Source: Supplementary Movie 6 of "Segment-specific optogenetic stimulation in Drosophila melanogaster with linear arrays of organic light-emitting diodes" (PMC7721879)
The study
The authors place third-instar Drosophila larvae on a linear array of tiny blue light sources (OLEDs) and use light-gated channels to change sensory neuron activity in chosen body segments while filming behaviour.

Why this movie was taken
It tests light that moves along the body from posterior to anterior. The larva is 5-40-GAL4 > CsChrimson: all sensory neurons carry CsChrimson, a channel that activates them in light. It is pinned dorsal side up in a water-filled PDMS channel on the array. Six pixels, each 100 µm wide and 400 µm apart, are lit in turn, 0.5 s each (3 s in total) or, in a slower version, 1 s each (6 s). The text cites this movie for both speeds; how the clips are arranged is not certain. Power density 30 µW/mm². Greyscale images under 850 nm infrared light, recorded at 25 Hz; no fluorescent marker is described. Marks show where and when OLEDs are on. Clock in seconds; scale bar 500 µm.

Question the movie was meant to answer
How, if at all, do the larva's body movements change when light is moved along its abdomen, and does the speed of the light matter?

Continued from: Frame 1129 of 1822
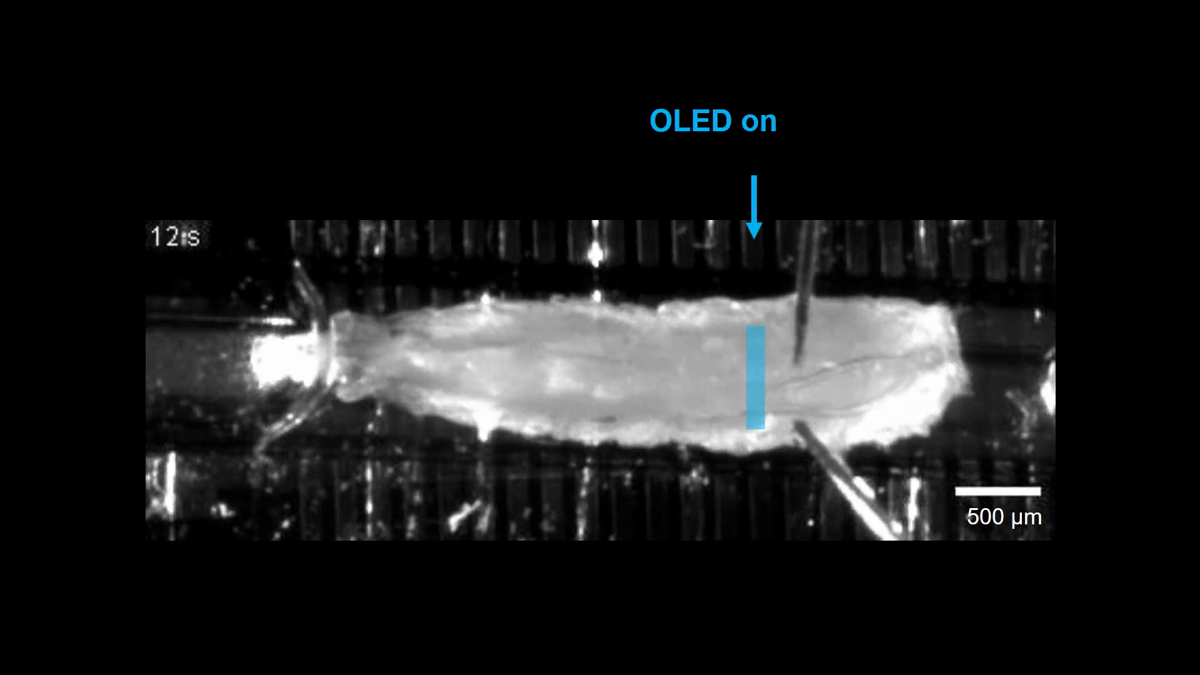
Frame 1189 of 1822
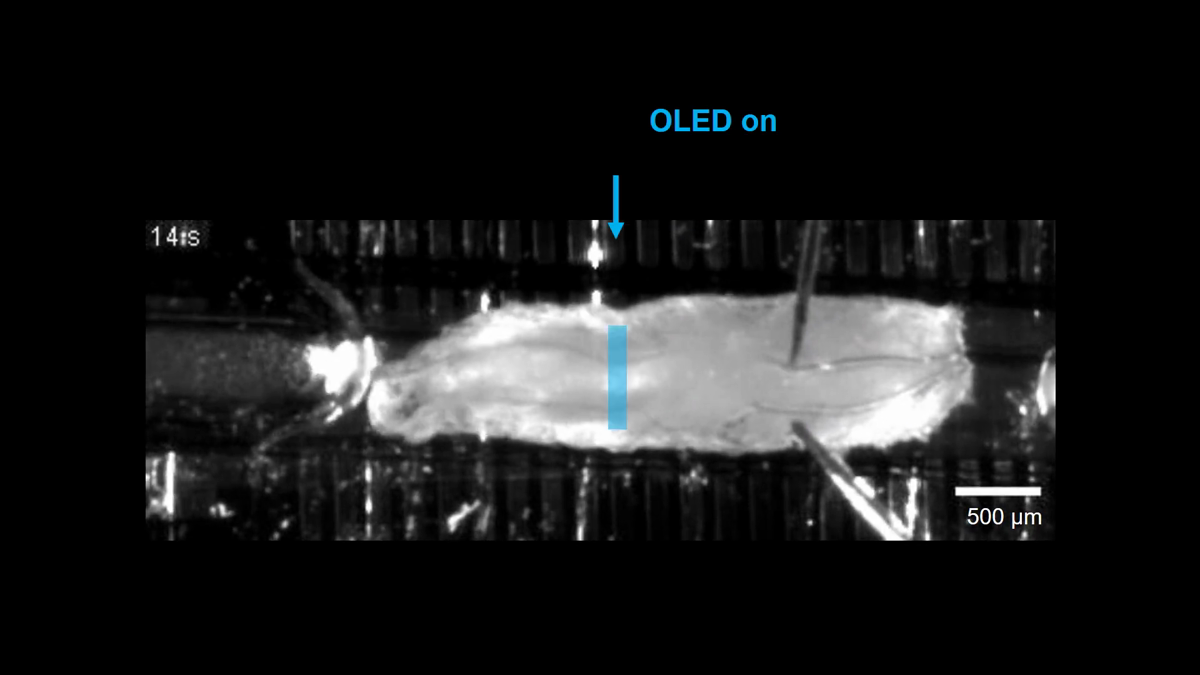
The forward wave pauses in the mid-body and then runs on into the head. Under the third site and the start of the fourth, bunched tissue stays in the flank at about the same place, just ahead of the posterior pins, as the light catches up with it. The head relaxes slightly at first. A related recording from this study shows a forward wave held at a single lit segment until light ends, so local sensory drive may detain the wave here too.

With the fourth site still lit, segments just ahead of it shorten strongly and drag the front half tailward. About half a second later the shortening appears more than 1 mm further headward, in the anterior segments. The head is drawn in by roughly 230 µm, pulling its restraint, and by 14 s the front is broad and bunched, with a rounded fold beside the restraint (possibly a partly freed head). The tail does not draw in again and its tracheal trunks run nearly straight.

This mid-body-to-head order fits the end of a forward wave better than a contraction starting at the head. Anterior muscles are now contracted while the rear is relaxed, the state from which a backward wave could start, but none has yet moved tailward.

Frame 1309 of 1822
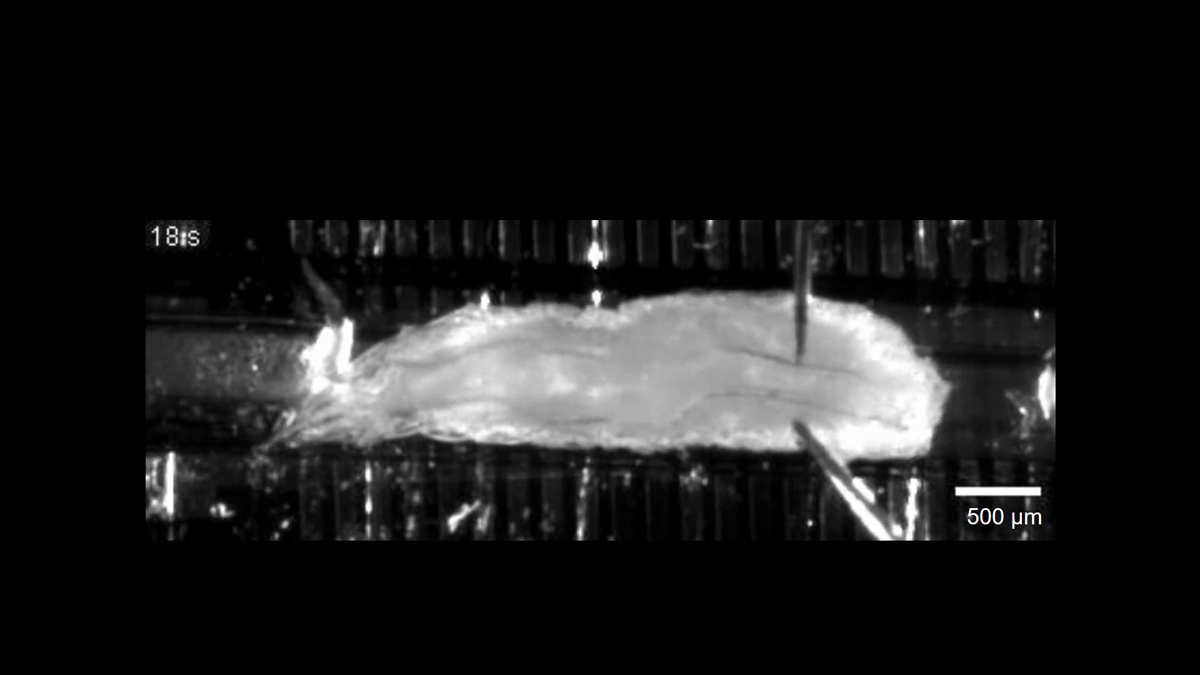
Contraction now passes from the front of the larva through the mid-body to the tail, the order of a backward wave. With the fifth site lit, the head re-extends as a taper alongside its restraint, so the rounded fold was more likely a partly freed head than bunched trunk, while the segments behind it stay bunched. From about 15 to 16.5 s the bunched tissue on one flank shifts roughly 450 µm tailward across the mid-body as the front smooths out. It fades briefly, reappears just ahead of the posterior pins near 17 s, and is followed by shortening behind them.

The tail first lengthens by about 100 µm as the light goes off, probably because tissue and fluid are pushed back ahead of the contraction. Between about 16.5 and 18 s it draws in by some 250 µm and rounds.

The wave moves against the direction of the light and outlasts it, when CsChrimson should have closed, so central circuits probably generate it, perhaps helped by natural proprioceptive feedback. The passage is clearer on one flank than the other and weak just before the pins. A separate tail contraction cannot be excluded, but forward wave turning into backward wave is now the better reading.

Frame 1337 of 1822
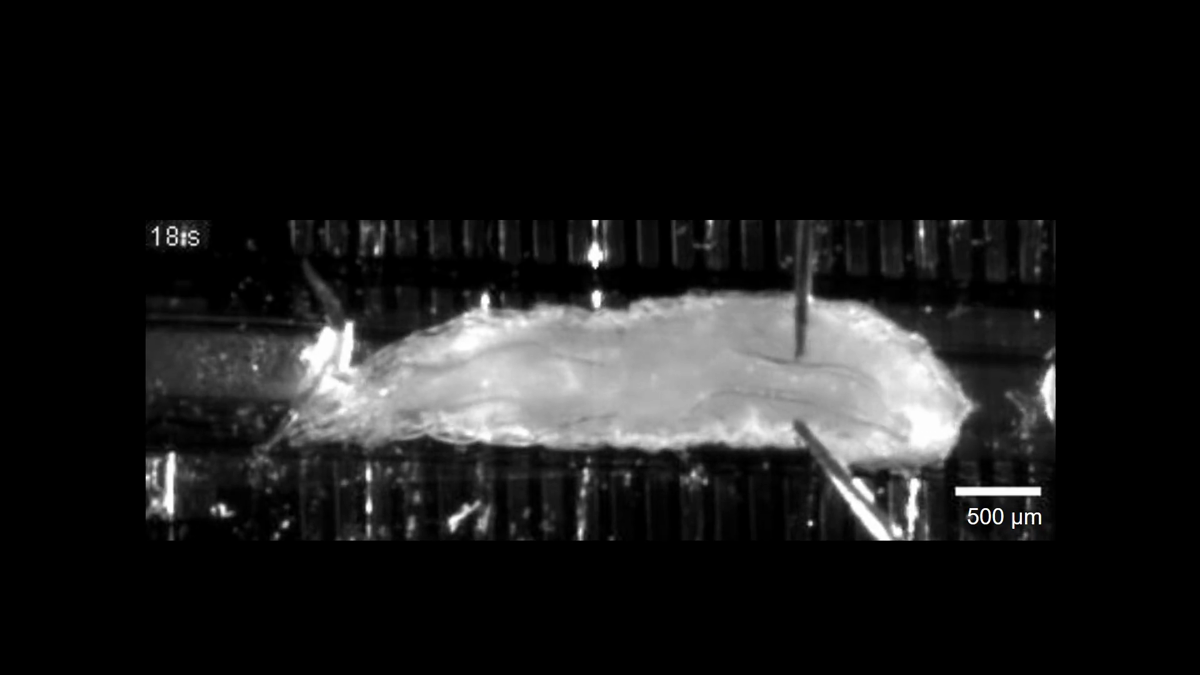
The posterior segments relax less than a second after their late contraction, and they do so unevenly. The tail tip first swings sideways by about 100 µm toward one flank with little lengthening. It then slides back by roughly 100 µm, mostly in the second half of the interval, and tapers again. Internal pressure probably refills the segments as their longitudinal muscles let go.

One tracheal trunk curves in the same sideways direction, and bright bunched tissue remains in that rear flank while the opposite flank smooths out. Longitudinal muscles there probably stay active longer, though uneven tethering by the pins could also steer the tail.

The mid-body outline hardly changes; only slight waviness of the anterior trunks appears. No contraction follows in the segments ahead, which weakens the idea that this tail retraction launched a forward wave. Relaxation here fits a backward wave ending at the tail, after bunching had crossed the mid-body in that direction, although the recording stops before the tail has fully returned.

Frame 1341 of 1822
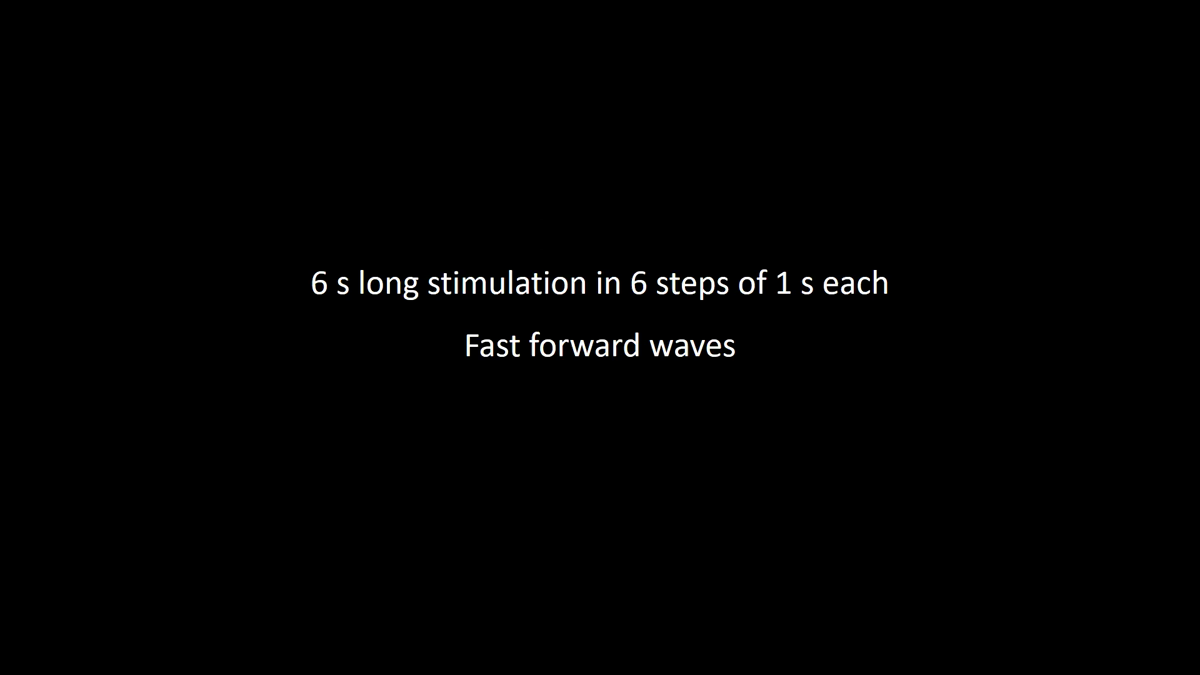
The slower false sensory wave apparently does not lead to one fixed movement: this title gives the same timing, six steps of 1 s, but the authors now report fast forward waves instead of a forward wave that reverses. The larva is out of view, so this is their reading, still to be tested. The previous recording ended as the tail relaxed after contraction had run tailward from the front, which supports their label for that trial.

If identical input can yield either outcome, central circuits probably choose direction according to their state at onset, such as recent activity, posture or pin load; a different larva is also possible. Several waves within 6 s would have to outrun light moving about 400 µm per second, so the light would act more as an excitatory drive than as a pacemaker. In other work, noxious or touch input near the tail promotes fast forward escape. Support here would be repeated tail-to-head contractions, absent before illumination.

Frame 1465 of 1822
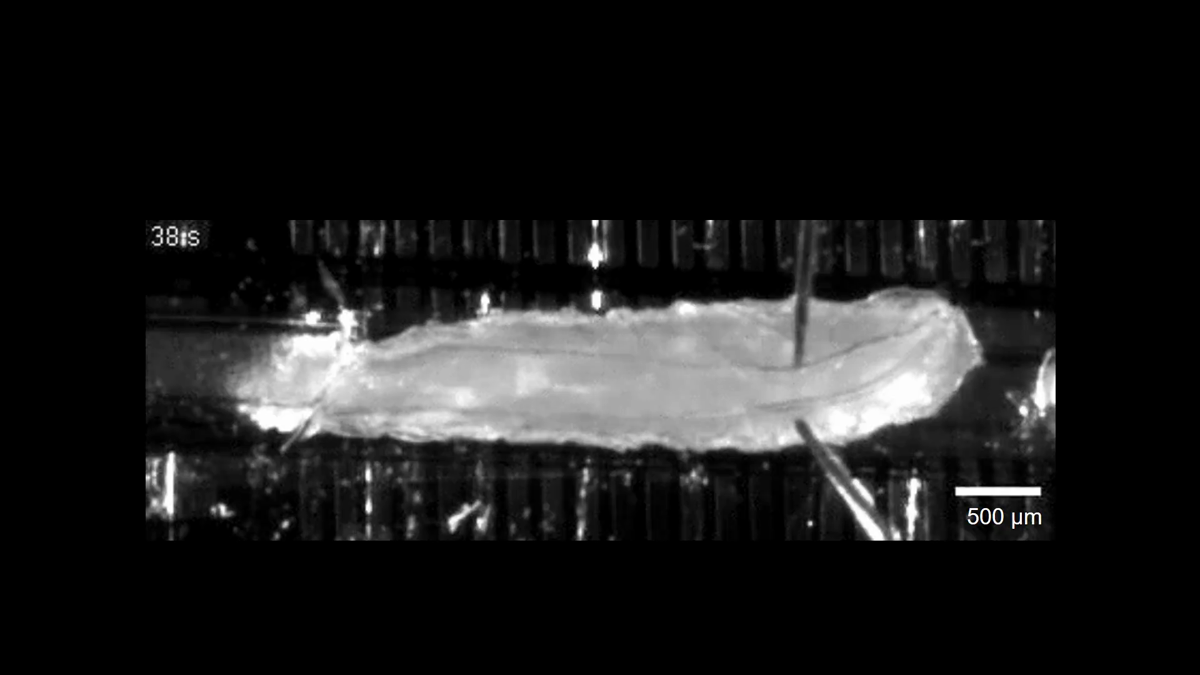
The larva's motor circuits are probably between stimuli here, but the body is not in a neutral posture. No OLED mark is visible at 38 s, so CsChrimson should be closed. The clock has passed the previous recording's last reading without restarting and the restraints look similar, so this is probably the same larva in a later trial. That would make a difference in circuit state a better explanation for a different outcome than a difference between animals.

The animal spans roughly 4.3 mm, with fairly smooth mid-body flanks and no obvious contraction wave. Its tail, however, curves toward one flank: both tracheal trunks bend that way behind the posterior pins, and one trunk dips where it meets a pin tip. Uneven longitudinal muscle tone could cause this, but pin load is at least as likely, and either could bias proprioceptive input before the light. One view cannot exclude a spontaneous slow movement, so the fast forward waves remain untested.

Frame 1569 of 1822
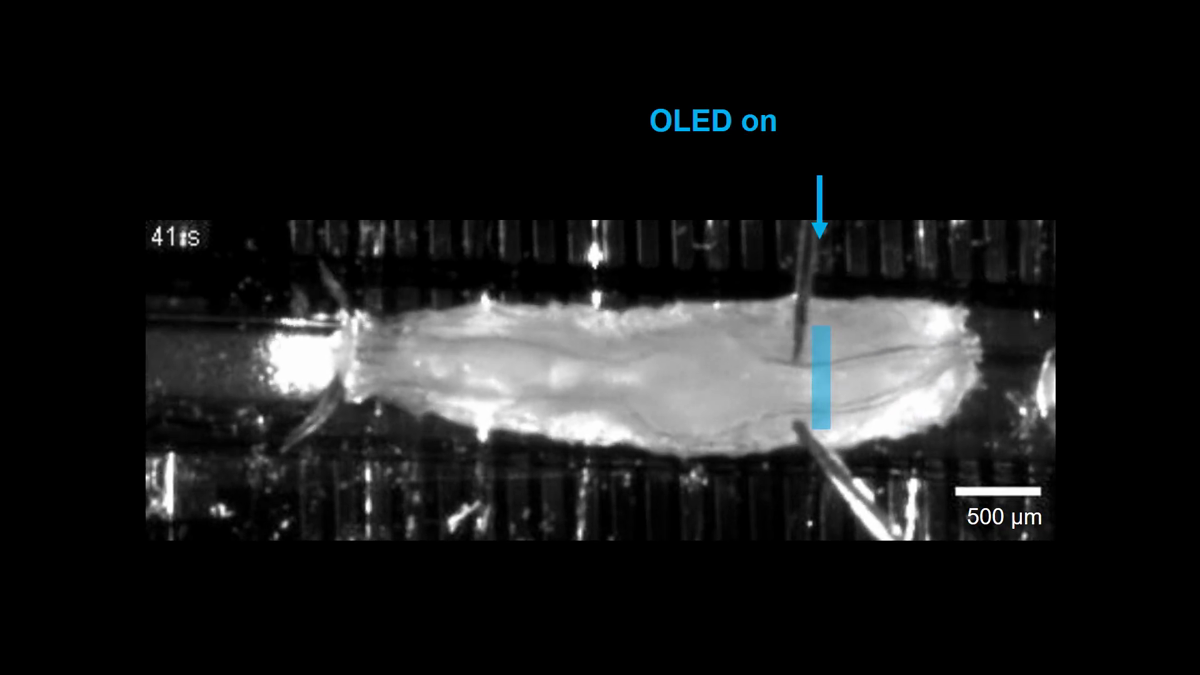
The motor circuits launch a rapid forward wave. The larva is still through 39 s, arguing against an ongoing spontaneous wave. About a quarter of a second after the first site lights at 40 s, the tail starts to contract; within half a second of onset it has drawn in by about 240 µm, straightened and rounded. Because the posterior pins have not moved, its earlier curve was more likely uneven muscle tone than the fixed pin load I favoured.

The tail begins to re-extend before the first site goes dark and regains its length by about 41 s. As it does so, bunching appears ahead of the posterior pins and moves more than 500 µm headward in about half a second. It is then over a millimetre ahead of the light, which has reached only the second site, so intersegmental circuits seem to carry it. Tail relaxation under constant light fits a passing wave, with central inhibition or sensory adaptation as alternatives.

The head compacts and is drawn tailward by about 250 µm while the wave is still in the mid-body, through pull along the body or early anterior recruitment. Repeated waves remain to be shown.

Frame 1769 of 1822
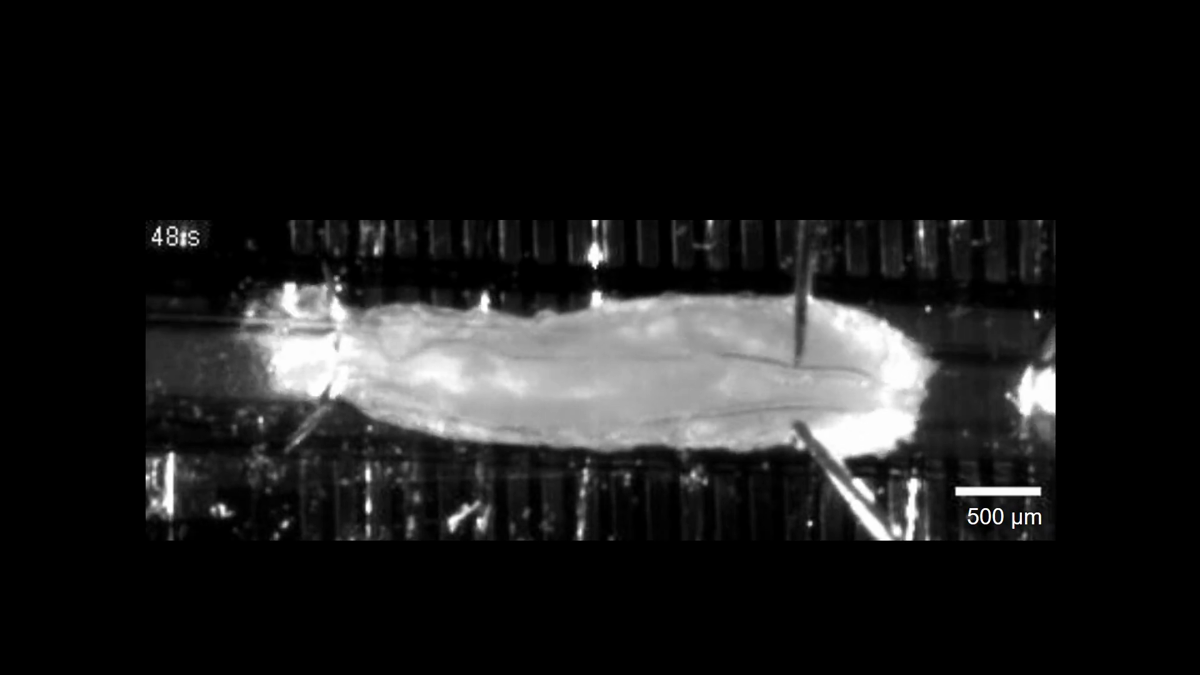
The larva produces repeated forward waves through its front two-thirds while the light is on and just after. The first, already in the mid-body, reaches the anterior segments by about 42.5 s as the front bends to one flank. A second begins in the mid-body near 43 s: bunching builds ahead of the fourth and fifth sites, the head is pulled in strongly and bows its restraint, and from about 45 s the bunching clears headward as the head re-extends. A third starts in the mid-body around 46 s, as the light ends, and passes forward over about 1.6 s at roughly 500 µm per second.

The waves start about 2.5 s apart and are not locked to the light. The first runs ahead of it, the second coincides with it near the mid-body, and the third follows it. Light therefore seems to excite a forward rhythm rather than pace each wave. The tail stays extended through the second and third waves, lengthening by about 150 µm, so these begin near or ahead of the posterior pins, which may hold the rear.

As the third wave reaches the front, the tail contracts by roughly 400 µm between 47 and 48 s and the head is pushed forward. This headward shift at both ends fits the piston phase that launches another forward crawl cycle.

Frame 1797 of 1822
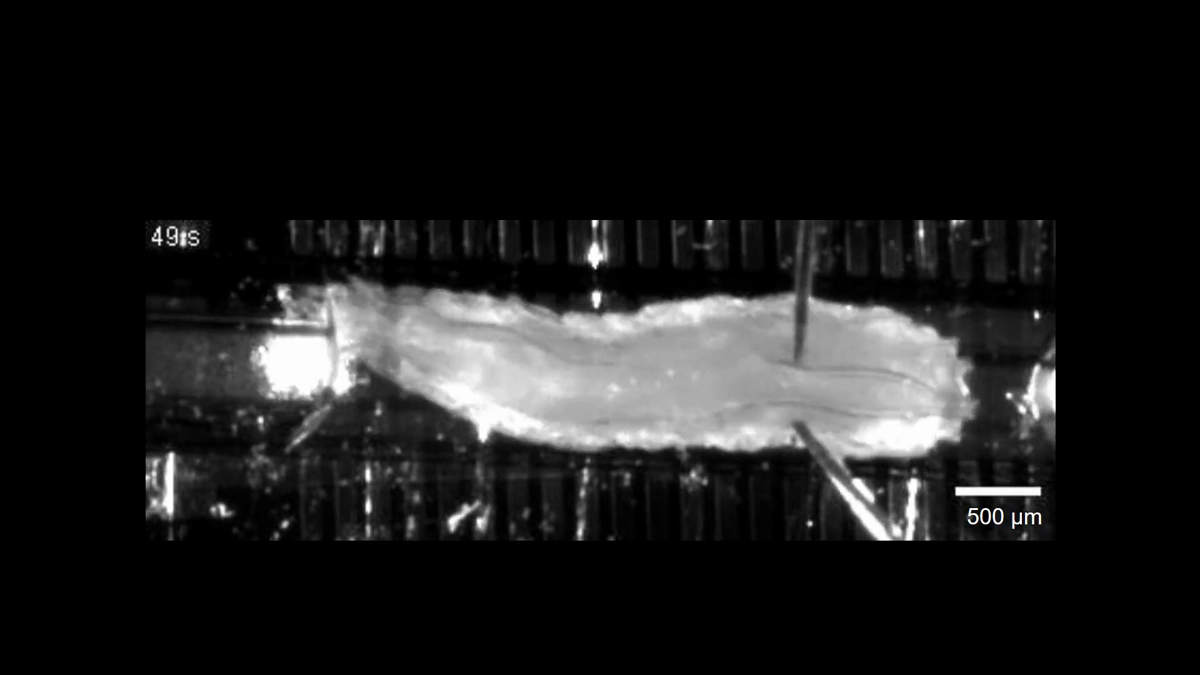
The tail contraction that follows the light passes into relaxation while movement shifts headward, making this a fourth forward wave and the only one since the first to include the tail. The tail draws in by about another 100 µm over roughly 0.3 s as the head end is pushed slightly forward, extending the piston phase. The tracheal trunks then bow just ahead of the posterior pins, probably as shortening spreads into those segments. Over the next 0.7 s the tail re-extends by some 350 µm and its trunks straighten, a mid-body flank dents, and the front half swings to one side while the head retracts by about 250 µm.

No OLED mark is visible, so central circuits and natural feedback probably carry this wave. It continues the forward sequence that ran during the light, whereas the earlier slow trial's late tail retraction came after tailward-moving contraction and had no follow-on ahead. The same stimulus thus leaves the circuits in opposite modes. The lopsided anterior contraction could also include a separate bend.

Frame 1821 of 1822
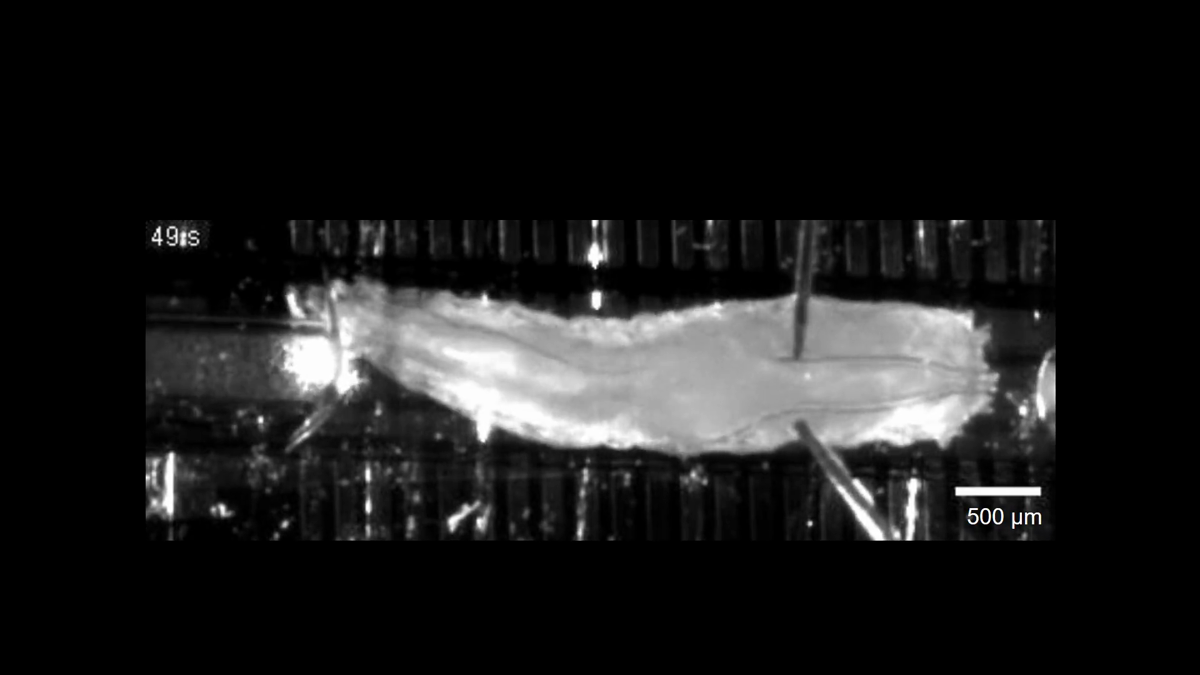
The larva's posterior segments finish relaxing while the front stays contracted, consistent with a forward wave nearing its end at the head. The tail tip extends by about another 120 µm, roughly half of it in the first 0.15 s, then almost stops; the rear squares off and the posterior spiracles come to protrude. Probably the longitudinal muscles let go and internal pressure refills the segments until the stretched cuticle resists. Meanwhile the head is drawn slightly further tailward, mostly early, and then holds, with bright folds of bunched tissue along one anterior flank.

The mid-body bulges toward that same flank and a tracheal trunk bows near its pin, so the front is held in a lopsided bend rather than symmetrically shortened. A turn following the wave therefore remains possible. No new tail contraction begins before the recording ends.

This closes a run of forward waves that began with the light and outlasted it by about 3 s. It suggests that the moving light switches on a central rhythm whose state shapes the output, rather than pacing each wave; a direct effect of light speed remains unsettled.

